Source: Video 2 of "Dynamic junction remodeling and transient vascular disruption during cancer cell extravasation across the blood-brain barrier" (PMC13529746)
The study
The authors made a knock-in zebrafish line, Ki(cdh5-eGFP), in which eGFP is fused to the C-terminus of endogenous VE-cadherin, an adherens junction protein of endothelial cells. They use it to film endothelial junctions in living larvae, and later to study circulating cancer cells in brain vessels.

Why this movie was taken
It is part of testing the new line during normal vessel development, with no cancer cells. It shows brain vessels in a living Ki(cdh5-eGFP);Tg(kdrl:ras-mCherry) larva, 60 hours post-fertilization, embedded in agarose. Green is VE-cadherin-eGFP, marking endothelial junctions; red is ras-mCherry, marking endothelial cell membranes; yellow is where the two overlap. Single merged panel, confocal imaging with z-stacks at 1 µm steps, 20x water-immersion objective. One frame every 20 min; the printed clock (hh:mm) runs from 00:00 to 10:20 over 32 frames. Scale bar 20 µm.

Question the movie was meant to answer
How do the shape and connections of these brain vessels, and the distribution of VE-cadherin at their junctions, behave over about 10 hours?

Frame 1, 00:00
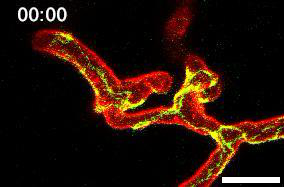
These are capillary-sized vessels in the brain of a living zebrafish larva at 60 hours, an age when brain vessels generally already carry blood while the network is still being remodelled. Each tube wall is made of thin endothelial cells, whose membranes carry ras-mCherry. VE-cadherin binds its counterpart on the neighbouring cell and, through catenins, couples to actin. Junctions must therefore seal the wall yet stay loose enough for cells to slide past one another as vessels sprout, fuse, widen or regress. Because the eGFP sits on endogenous VE-cadherin, its pattern should show where cells meet, and the movie can test whether junctions rearrange as vessel shape and connections change.

The endothelium already forms connected tubes about 8 µm wide, with membrane outlining a darker interior that suggests open lumens. VE-cadherin runs in lines along the tubes, as expected where elongated cells border each other lengthwise, and is concentrated at branch points, where several cells probably meet. In the centre, a short, blunt branch points toward the neighbouring branched vessel across a narrow gap, with VE-cadherin along its lower edge and little at its rounded tip. It could be a growing sprout, a retracting branch, or a vessel leaving the imaged depth; one frame cannot decide.

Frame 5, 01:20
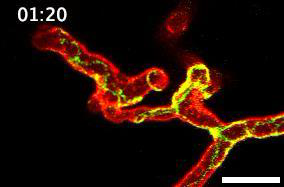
The endothelial cells are rearranging their junctions within tubes that stay connected. Near the end of the blunt central branch, VE-cadherin goes from a short line along the edge to an arc and then a nearly complete ring, about 6 µm across, around a dark interior; most of this happens by 00:40. The tip does not advance or send out visible filopodia, so active sprouting looks less likely. The ring is probably a border encircling a tube that bends into depth and is seen end-on, though a junction ring at a new contact could look similar.

In the connecting vessel below it, a mostly single VE-cadherin line resolves into two parallel lines joined at one end, while the tube narrows slightly. This could be a narrow cell extension bordered by junctions on both sides, as cells shift along each other. On the facing vessel, VE-cadherin also outlines a rounder, more continuous loop, so its cells are probably changing their contacts too.

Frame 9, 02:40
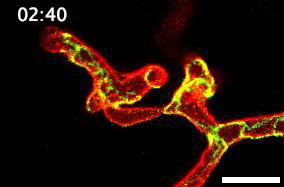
The connecting vessel is being rebuilt, probably from a tube walled by two overlapping cells into one walled by a single cell. The pair of VE-cadherin lines shortens steadily toward the facing vessel, from about 14 to 4 µm in 80 minutes, and closes into a small ring near the branch point. The stretch left behind keeps its membrane but shows no VE-cadherin lines, as expected if one cell now wraps it without a seam. This fits the earlier idea of a narrow extension, which is now withdrawing.

Between 02:20 and 02:40 the tube pinches to a thin neck beside that ring, while the junction-free stretch bulges. In other zebrafish vessels, pruning passes through such a single-cell stage before the lumen collapses and the cells part, so this link may be regressing, though it remains connected and could reopen.

The central branch does not advance and its VE-cadherin ring persists, though less complete, again arguing against sprouting.

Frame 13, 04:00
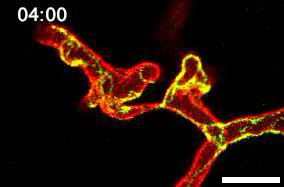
The connecting vessel is moving further toward regression, and its last contact with the facing vessel has shrunk to almost a point. By 03:20 the small VE-cadherin ring at the neck has left the tube and lies as a narrow loop along the facing vessel's wall, ending in a bright spot where the link attaches. The neighbour's extension has thus probably withdrawn completely, leaving the link cell held by a small remaining junction. In a zebrafish eye vessel, the ring at the attachment site likewise constricts to a single point as the branch detaches (PMC3795766). The wall there is drawn into a sharp corner, which suggests tension, though this movie cannot measure it.

The link stays swollen until 03:40, then narrows from about 6 to between 4 and 5 µm by 04:00, as expected if its lumen is deflating, though a continuous passage was already doubtful at the neck. Meanwhile VE-cadherin appears in the link's other end, first as a small loop, then as a patch, so borders there are shifting too, perhaps as the link cell is drawn into that vessel. Membrane still bridges the gap, so separation has not occurred.

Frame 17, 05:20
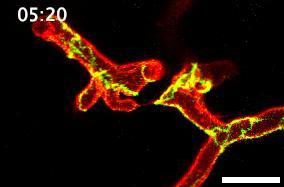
The link cell is now close to detaching, and the vessel between the two tubes has lost any visible lumen. The link tapers by 04:40, hangs on a membrane thread about 4 µm long by 05:00, and by 05:20 its body is a rounded stump on a fainter thread of about 5 µm. VE-cadherin still marks the thread's anchor on the facing vessel, whose corner is drawn 2 to 3 µm toward the link. That supports tension carried through a surviving junction, probably from the retracting cell.

At the other end, the VE-cadherin patch leaves the link and joins the border along the central branch by 04:40. The link cell's remaining contacts therefore probably lie in that vessel, which would let it be reabsorbed rather than die; its membrane shows no fragmentation.

Other branches come into view around it. Beside the link's base, the earlier bulge of the central vessel becomes a short tube outlined by VE-cadherin, and at 05:20 a dim tube without junction lines appears behind the facing vessel, probably because the tissue tilts. The same tilt could explain why the facing vessel's rounded junction loop collapses into a narrow, dense fold, though a cell shrinking its surface remains possible. A side bulge upstream flattens into the tube.

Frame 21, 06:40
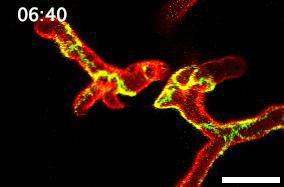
The endothelial link's last thread now fades from view, so this connection is either broken or held by a strand too thin to detect. The thread still spans the gap at 05:40, is barely above background at 06:00 and cannot be followed at 06:20 or 06:40. The stump withdraws about 5 µm, leaving a gap of roughly 10 µm. Its membrane stays intact, supporting reabsorption over death.

At the stump's base, patchy VE-cadherin resolves by 06:20 into a scalloped, continuous border within the central vessel, while membrane gathers beneath it. The link cell is probably folding its surface into that wall while keeping contact with its neighbours there.

The facing vessel's corner opens from about 50° to 80° as the thread fades, but its tip stays within about 1 µm and does not spring back. The pull may be falling gradually, while the VE-cadherin-rich junction and its cortical actin hold the shape. Nearby, the dense fold reopens into a loop about 6 µm wide, so the earlier collapse was reversible, or partly tilt, rather than lasting cell shrinkage. At the branch point below, closed junction loops give way to converging lines, showing that intact vessels also rearrange.

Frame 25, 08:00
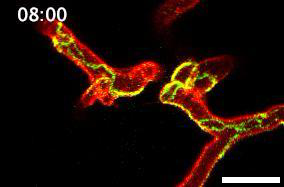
The endothelium seems to have pruned one of two parallel routes, not the only connection. At 07:00 the blunt central branch continues as an open tube into the facing vessel beside the regressing link. The central vessel's side branch and the dim tube behind the facing vessel also look longest or brightest then, while the vessel above vanishes, so the imaged depth has probably shifted. A fusion made and lost within 20 minutes is unlikely, so the branch's VE-cadherin ring was probably a border within this tube. Flow through this route could have made the link redundant; in zebrafish brain, pruning favours loop segments with low, variable flow (PMC3419171), though flow is unseen here.

The link's stump shortens further into a small nub, consistent with reabsorption. A faint membrane strand again spans the gap from 07:00 to 07:40 and is not continuous at 08:00, so a thin tether outlasted the first fading of the thread. The facing vessel's corner keeps relaxing, from about 80° to 95° by 07:00 and 110° by 08:00, and withdraws about 2 µm, as expected if tension falls and its cortex remodels. VE-cadherin now forms an arched border there, while the central branch's lower junction lengthens, so cells keep extending contacts as walls smooth.

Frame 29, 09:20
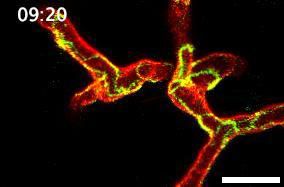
The endothelium is finishing one repair while another branch comes into clearer view. The pruned link's stump merges into the central vessel's smooth lower wall with no fragmentation, supporting reabsorption. At 08:40 and 09:00 a faint strand about 8 µm long trails from the facing vessel's corner toward the former stump but fades before reaching it. The last thread may have parted nearer the stump, though an undetectably thin stretch remains possible. The corner opens to about 140° and withdraws about 3 µm, consistent with lost tension.

On that vessel, the VE-cadherin loop narrows by 08:20 from about 7 to 5 µm, then extends between 09:00 and 09:20 to about 12 µm, where it meets a vessel from above. Dim membrane already joined these two tubes at 00:00, so this is probably an existing connection brought into the imaged depth; the vessel's reorientation within the same 20 minutes fits a tissue shift better than growth.

In the central branch, VE-cadherin again forms a ring near the tip, and the lower seam broadens from one line to a smooth line plus a jagged inner one by 08:40. Neighbouring cells may be overlapping there. Junction-based protrusions in other zebrafish vessels give double lines but last about 6 minutes (PMC6119192), too brief to follow here, and an oblique view of the seam could also split it.

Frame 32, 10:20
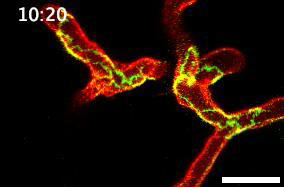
The endothelium ends the movie with its pruned layout intact while cells keep rearranging their junctions. The severed link has not reopened; only a faint trace beside the facing vessel's rounded wall lies in the gap, and it does not span it.

On the facing vessel, the elongated VE-cadherin loop opens and re-forms without extending further. From 10:00 its base becomes a dense patch about 6 µm across, probably where several cell borders crowd together at the bend, though stacked folds could look similar. Dim membrane continues from the loop into the vessel above, consistent with the connection faintly present at the start.

In the central branch, the junctional ring is drawn out at 09:40 into two VE-cadherin lines about 10 µm long that run almost to the facing vessel, as expected for cell borders along a continuing tube. The lines fade by 10:00, and a gap of about 3 µm is clear by 10:20. Because this gap has narrowed and widened along with other depth changes, the tube probably dips out of view, but its continuity is not proven. The lower seam turns from a double line into a jagged mesh, again consistent with overlapping cells.

At the lower branch point, the bright VE-cadherin retracts toward the fork, while a thin line persists along one edge of the leg, which stays wide. One edge-on seam may be enough there, and dimmer junction signal alone does not mean pruning.

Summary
Brain capillaries are tubes of thin endothelial cells held together by VE-cadherin, which must keep the wall sealed while cells exchange neighbours. Over 10 hours this network prunes one connection while the wider tubes around it persist. At 00:00 a link joins the central and facing vessels. Its VE-cadherin line appears doubled by 01:20, then shortens toward the facing vessel until 02:40, leaving a stretch without visible seams that is probably walled by one cell. That stretch bulges beside a narrow neck, narrows from 04:00, hangs on a membrane thread by 05:00, and by 05:20 is a rounded stump. The thread fades from view by 06:20, a faint strand spans the gap again from 07:00 to 07:40, and no continuous bridge is seen from 08:00. The stump merges into the central vessel by 09:20 without fragmenting, which favours reabsorption over cell death. The facing vessel's pointed corner opens gradually from 05:20 onward, probably as tension falls. Elsewhere, junctions keep shifting between lines, loops and mesh in tubes that remain wide. The blunt central branch never clearly sprouts and probably continues out of the imaged depth.

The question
The movie answers this partly. It clearly shows one link narrowing, thinning to a thread and disappearing as a visible connection (00:00, 02:40, 05:20, 08:00), and it shows VE-cadherin being redistributed throughout. VE-cadherin leaves the link's middle before the link collapses, remains at its anchor on the facing vessel until late, and later borders the smoothed walls. At the lower fork, junctions rearrange without any loss of connection (00:00 to 10:20). The vessel above the facing vessel is joined to it by dim membrane from the start, so the loop that lengthens at 09:20 is probably not a new connection. The movie does not settle whether the last thread broke or whether the central branch is continuously joined to the facing vessel, because the imaged depth shifts: the gap between them narrows and widens as other deep branches brighten and dim. Flow and individual cell outlines are not visible, so cause and cell number remain inferred.

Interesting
First, the link dismantles asymmetrically: its junction pair withdraws toward the facing vessel, whereas its remaining cell body retracts into the central vessel. This closely matches a pruning route known from zebrafish gut vessels, in which cells move to opposite sides, one bridging cell fuses with itself into a seamless tube, the lumen then collapses, and the last contact shrinks to a spot (PMC4401649). I am fairly confident of the directions, less so of the cell identities. In the brain about 15% of prunings instead involve dying, blebbing cells (PMC6031709), which are not seen here. Mosaic single-cell labelling with a nuclear marker and blood-flow imaging would test this.

Second, the facing vessel's corner relaxes slowly instead of recoiling. It opens from about 50° at 05:20 to 80° at 06:40, 110° at 08:00 and 140° by 09:20, while its tip stays put until about 06:20 and then withdraws. A weakening residual tether or a stiff, VE-cadherin-rich cortex could slow it. Confidence is good for the time course and low for the mechanism. Laser-cutting the thread while imaging actin and measuring recoil would separate these.

Third, the leg below the fork starts with bright VE-cadherin lines, loses most of them by 05:20, and later keeps mainly a thin line along one edge, brightest near the fork until about 09:20, yet it stays wide. Cells may have rearranged so that one seam suffices, or the seams may have rotated or left the imaged depth. Confidence is low; deeper stacks with ZO-1 and single-cell labelling would decide.

